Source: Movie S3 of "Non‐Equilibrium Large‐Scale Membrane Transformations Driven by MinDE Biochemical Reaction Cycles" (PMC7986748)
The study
A cell-free system with no living cells. The authors build model lipid membranes on diphenylalanine (FF) dipeptide crystals, lying on a coverslip already coated with a supported lipid bilayer of the same lipid composition (standard mix DOPC 50%/DOPE 20%/DOPG 30%). They use such membranes to study the E. coli Min proteins MinD and MinE.

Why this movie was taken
It is part of the description of the model membrane itself. No protein is present. The FF crystals are dissolved while the lipid that covered them is filmed. Red is taken to be the membrane dye (Atto655-DOPE, 0.1 mol % in the paper's related figures); the crystals themselves are not said to be labelled. Single panel, one colour. The printed clock is minutes:seconds, from 00:00 to 07:08, 108 frames, so about 4 s apart if evenly spaced. Scale bar 10 µm. The exact lipid mix and buffer of this recording are not stated.

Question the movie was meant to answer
What happens to the shape, extent and position of the crystal-supported membrane as the FF crystals dissolve without protein, and over what time?

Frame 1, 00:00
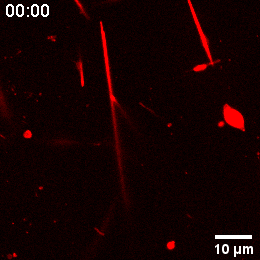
Lipid membrane here takes its shape from a peptide scaffold. Diphenylalanine (FF) molecules stack into stiff, needle-like crystals, and a fluid DOPC/DOPE/DOPG-type membrane coats them, above a coverslip carrying its own supported bilayer. Anionic DOPG probably helps the lipid adhere to the peptide. The signal presumably comes from Atto655-DOPE, so it reports lipid, and the crystals are seen only through their coats. FF assembly is reversible (PMC4266524): crystals lose molecules when free peptide falls below its solubility. Dissolving them without protein asks whether the membrane holds its form once its support goes, or retracts, rounds up or breaks apart. Any movement would then need no Min activity.

At the start the scaffold still appears to be in place. Lipid outlines a straight rod about 50 µm long, with a fainter branch partway along, plus other straight rods nearby. The long rod dims and blurs toward one end, more likely because it tilts out of focus than because its coat is thinning. Rounded and lens-shaped bodies, the largest about 8 µm long, hold dense lipid, perhaps vesicles or multilayered aggregates. The coverslip bilayer is barely visible, possibly because it lies outside the focal plane. One frame cannot tell whether dissolution has begun.

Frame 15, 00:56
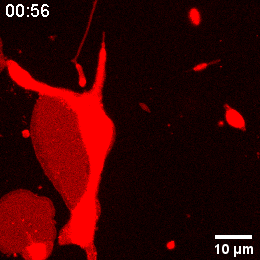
The rods give way within about 20 s and their lipid collapses into thick, soft masses, as expected if the FF cores dissolve or break. At 00:04 the long rod is still straight, though swung to a new angle, perhaps by flow or loss of attachment; by 00:12 it has fattened into a spindle. A second long rod slants in and meets its lower end by 00:16, and the two merge into one lumpy, branched body by 00:24, so more than one coat feeds it. Another rod, over 20 µm long, shrinks to a 6 µm oval in the first 16 s, and a short one becomes a teardrop: without a stiff core, membrane tension rounds the lipid up.

These masses then feed thin, even sheets. One is present by 00:20; another starts by 00:28 and reaches about 15 by 30 µm at 00:56. Over the last 20 s its free edge advances about 7 µm, slowing, while the mass slides the other way by about 5 µm and leaves sheet behind. The study describes such sheets as flat vesicles, that is, two bilayers pressed together and probably drawn out by adhesion to the coverslip bilayer. If they lie on the coverslip, focus poorly explains the underlying bilayer's faintness, contrary to my earlier suggestion; it may carry little dye.

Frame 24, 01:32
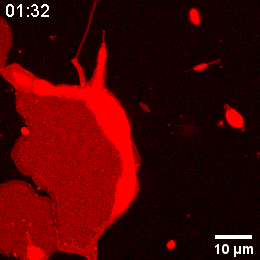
The collapsed lipid keeps unloading into its sheet, which grows from about 15 by 30 µm to roughly 30 by 45 µm. The sheet stays equally bright while it grows, so lipid is being added; a bilayer tolerates only a few percent stretch (PMC5102442). Meanwhile the dense mass narrows and its lower lobe gives way to sheet.

Most of the gain comes where the mass itself moves off, up to about 10 µm at a nearly steady 0.25 µm/s, leaving sheet behind. The opposite, free edge advances about 6 µm and slows, bulging into lobes around a small lipid body, present from the start, that probably pins it. A thin fringe also appears on the mass's leading flank from about 01:08. On bare glass-like supports, multilayered lipid spreads as a double bilayer whose lower sheet stays fixed while the upper one slides (PMC5102442); a flat vesicle fed by this mass could spread in a similar way.

This sheet and its neighbour come side by side around 01:04–01:08, yet a thin gap persists, so their edges do not readily fuse, as expected of two closed rims. A nearby bulb-ended thread evens into a tube and reaches the mass. Distant isolated bodies stay nearly unchanged, perhaps because they are sealed or still contain crystal.

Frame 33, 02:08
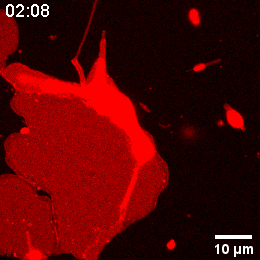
The dense lipid mass is now emptying on both flanks. Its lower lobe shrinks and pulls back toward the thicker body, leaving a ridge about 14 µm long with sheet on both sides. Up to about 01:52 the lobe mostly shifts outward with only a narrow fringe ahead of it. The fringe then widens from about 2 to 9 µm in roughly 16 s, half because its edge advances about 3.5 µm and half because the lobe peels back about 3 µm into the ridge.

The new sheet is about as bright as the old one, consistent with the same number of bilayers spreading from a shared reservoir. The mass thus acts as a source between two spreading fronts, and stops sliding outward where the second front opens. The ridge may be a tube or a multilayered fold not yet drained. Lipid also leaves the upper spike's tip as its base broadens, probably flowing into the mass.

The older free edge gains only about 2 µm, still notched at its small lipid body. The neighbouring sheets press closer, but most of their seam persists, so fusion remains unproven.

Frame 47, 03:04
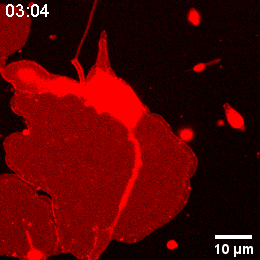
The dense mass keeps feeding its newer sheet, now the main place where membrane spreads. Measured from the ridge, this sheet widens from about 9 to 16 µm. Its front advances about 4 µm in the first 20 s, then mostly 3–4 µm in the next 36 s. Slowing fits drag that grows as more bilayer slides, though a tightening reservoir could also limit supply. The front also moves unevenly: notches hold for several frames and then fill within about 4 s, as between 02:36 and 02:40, so parts of the edge are probably pinned.

The lower lobe meanwhile retracts about 10 µm and the main body broadens outward, so some lipid is probably pulled back into the body rather than spread directly. The lobe leaves more ridge behind, roughly doubling its length: the ridge is being drawn out. The upper spike's base thins to a film.

The main sheet and its separate neighbour dim by about 15%, but a third sheet farther off does not, so a tilted shift of focus is likelier than bleaching or thinning. Many margins now show two fine lines about 1 µm apart with a dimmer gap, as the walls of a water-filled rim would; this supports flattened vesicles over a single open-edged bilayer. The older free edge and the seam barely change.

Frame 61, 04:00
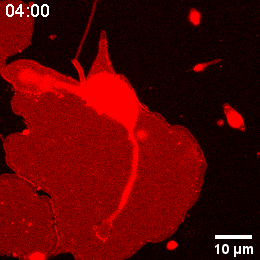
The spreading membrane is now closing around its own ridge. The newer sheet's lower edge advances roughly 4 µm and, between 03:40 and 03:44, joins the older sheet below the ridge's tail, so the ridge no longer ends at an outer margin but in a thin-outlined loop within the sheet. No seam shows outside the loop where the two sides meet, although the seam with the neighbouring sheet persists. They are therefore probably one connected flat vesicle, or rims that have fused, around undrained lipid.

At its broadest, the front gains about 3 µm, some before and some after 03:40, as notches and lobes form and even out. Stretches of it stand still while others move, so pinning and release probably contribute alongside drag. The reservoir drains through its left arm, spike base and outer flank, becoming a compact body. A blurred round body leaves focus outside the sheet and a similar one appears above it, next to the upper end of the ridge, perhaps a drifting vesicle.

The dimmed sheets brighten again, so the earlier dimming was probably focal rather than bleaching.

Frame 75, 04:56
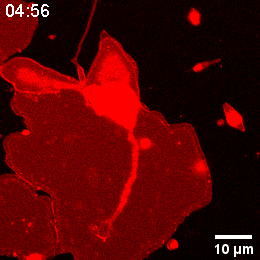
The dense lipid mass opens a third outlet, spreading through the thin film at the spike's base. Until about 04:20 that flank barely moves; its edge then swings out, and by 04:48 the spike has become a sail-shaped lobe, widening from about 5 to 12 µm midway up while its tip stays put. The mass's upper border retreats about 3 µm, leaving lipid that grades from dense to thin, unlike the even older sheets. The lobe is probably still multilayered near the source, with fewer bilayers sliding out ahead. The late, abrupt start suggests release of a pinned edge rather than a gradually slowing supply.

The newer sheet's front becomes angular: one corner advances about 4 µm while the margin just below barely moves, held where it has met a lipid speck that lay on the coverslip from the start. Such adsorbed specks are likely pinning sites. The ridge persists, and the tube narrows at its kink. One of the isolated round bodies begins to open from a dense drop into a ring, as a swelling vesicle would.

The main and separate sheets dim by about 20%, while rims and blurred round bodies sharpen; a third sheet dims far less. An upward, tilted focus shift would explain this if rims stand slightly above the sheets, as the swollen margins of flat vesicles would.

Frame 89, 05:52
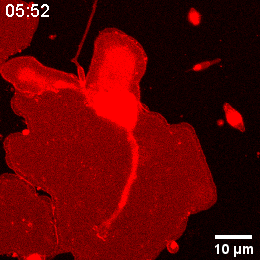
The third outlet now carries most of the visible draining, and the dense mass is pouring into its lobe. The mass's upper border retreats another 2–3 µm while the lobe's bright core grows by more than half in area, so lipid is moving from the reservoir into an intermediate layer. A thin, more even fringe stays ahead of it, as expected if a multilayered stack sheds bilayers at its base. A domed, out-of-focus stack could look similar.

The lobe's outer side bulges first; after about 05:32 the pointed tip fills out, widening from roughly 5 to 10 µm just behind it but lengthening by less than 1 µm. The waist below hardly moves, so local pinning still shapes the spreading edge.

The newer sheet shows the same stop-and-go: its margin still holds at the lipid speck, making a notch below the corner, while the formerly stalled stretch beyond the speck moves out about 2–3 µm and runs against a small body. That body has opened into a thin ring around a dense remnant, so it is probably a vesicle unfolding its own store. A lens-shaped body likewise keeps its outline while its dense core has shrunk and thin ends appear. The older edge and the seam barely change. The ridge persists, still undrained.

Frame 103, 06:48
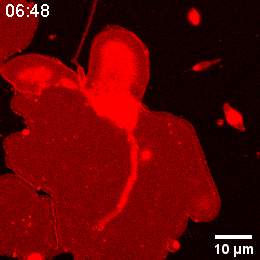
Spreading continues as a series of local releases, with held, concave stretches of membrane edge giving way one after another. The left arm's outer flank bulges by 06:20, the notch near the shoulder of the newer sheet straightens between 06:28 and 06:40, and the third lobe's waist fills only between 06:40 and 06:48. The waist thus supports pinning: adhesion probably drives lipid outward, while edge tension smooths each indentation once its pin fails.

The left arm's dense core separates into two patches as its thin fringe widens, so its store may be redistributing or losing its thick link to the main mass. The third lobe's core lengthens by only 1–2 µm, and the mass hardly shrinks. The newer sheet's corner rounds and advances about 3 µm downward, mostly before 06:24, but the notch beside it stays fixed at its lipid speck.

The ridge persists, but its terminal loop contracts into the tail and leaves a bright speck where the loop's far end had been held, suggesting slow retraction after another pin lets go. A blurred round body sharpens again beside the ridge by 06:16–06:20. One has come and gone from focus there since about 03:52, so it is more likely a loosely held vesicle above the sheet than a bud from the ridge.

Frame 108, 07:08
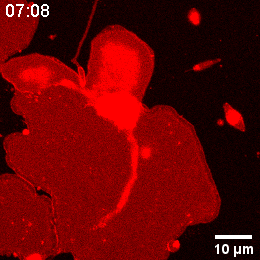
The membrane is still spreading as the recording ends, so the lipid has not settled some seven minutes after its peptide scaffold gave way. The newer sheet's shoulder beside the dense mass swells outward about 2 µm, but a point farther along holds, making a rounded bulge. The notch below the sheet's corner persists until 07:00, then fills by about 2 µm within 4 s. The bright speck at its apex stays behind inside the sheet; it lay on the coverslip before the membrane arrived, so the edge has probably overrun a real pinning site.

The third lobe's outer flank advances about 1.3 µm and turns angular while its tip stays still; its core widens too, so the multilayer probably keeps feeding the fringe. A dense strand still joins the left arm to the mass, weakening my suggestion that this link was being lost. The ridge changes little, keeping its undrained lipid. The round body fades and returns beside the ridge, as a loosely held vesicle would.

Without protein, then, scaffold loss ends in collapse and slow, uneven spreading of what are probably flat vesicles, rather than preserved rod shapes.

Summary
A fluid lipid membrane coats FF peptide crystals, which hold it in shape; without that stiff core, tension and adhesion to nearby surfaces take over. At 00:00 lipid outlines straight rods, one about 50 µm long. That rod swings by 00:04, fattens by 00:12, meets a second rod, and by 00:24 lumpy, branched masses and the first sheet have replaced both. Another rod rounds up from over 20 µm to 6 µm in 16 s. The masses then unload into thin, even sheets, most likely flat vesicles spread by adhesion. One sheet reaches about 30 by 45 µm by 01:32 as its source slides off it at about 0.25 µm/s. A second front opens on the mass's other flank, widens rapidly around 01:52–02:08, and encloses an undrained ridge by 04:00. A third outlet opens after about 04:20 and becomes a broad lobe. Later edges advance in local jumps, as if pinned and released. At 07:08 a dense reservoir and the ridge remain. Some isolated bodies also change slowly: the spindle and lens gain thin margins around shrinking dense cores, and one round body opens into a ring.

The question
The movie answers this partly. Without added protein, the membrane loses its rod shape within about 20 s, then spreads far beyond the crystal's footprint for nearly seven minutes without settling. Connected membrane in view grows at about 12 µm²/s around 01:08–01:56 and still at about 2 µm²/s in the last minute. Compare 00:00 with 01:32, 04:00 and 07:08. Its position changes too: the rod swings, and the mass slides about 18 µm between 00:36 and 02:12. Some lipid stays compact, so the response is uneven. The study describes the product as flat vesicles. Double-lined rims and persistent seams agree with that, but a single focal plane cannot show sheet height or count bilayers. The crystals are unlabelled, so dissolution is inferred; breakage or flow could contribute to the collapse. Some sheets leave the field. This is one recording, with unspecified lipid mix and buffer.

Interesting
First, the sheets hold more lipid than one bilayer around the long rod could supply. A rod about 1 µm thick offers roughly 150 µm², whereas the connected sheets cover over 2,500 µm² in view, and twice that in bilayer if they are flat vesicles. At least one other rod visibly joins; coats may also be multilayered. The mismatch is fairly certain, the shares are not. Z-stacks through dissolution, calibrated against single-bilayer brightness, would test this.

Second, neighbouring sheets keep a seam from about 01:04 to the end, yet two fronts from one reservoir merge by 04:00 without one. Supported lipid patches usually merge on contact (PMC9097520), so closed, folded rims are a plausible barrier; debris might also keep edges apart. The seam is clear, the cause a guess. Bleaching across both boundaries would test continuity; height imaging would separate bilayers from flattened vesicles.

Third, held edges release suddenly, as when a notch fills within 4 s after 07:00. That notch sat at a lipid speck that lay on the coverslip from 00:00 and stopped the front from about 04:00; the older free edge is likewise notched at a lipid body. Adsorbed lipid is therefore a good candidate for the pins, though other notches show no such speck and may reflect defects in the underlying bilayer. A second dye in the coverslip bilayer would separate the two.

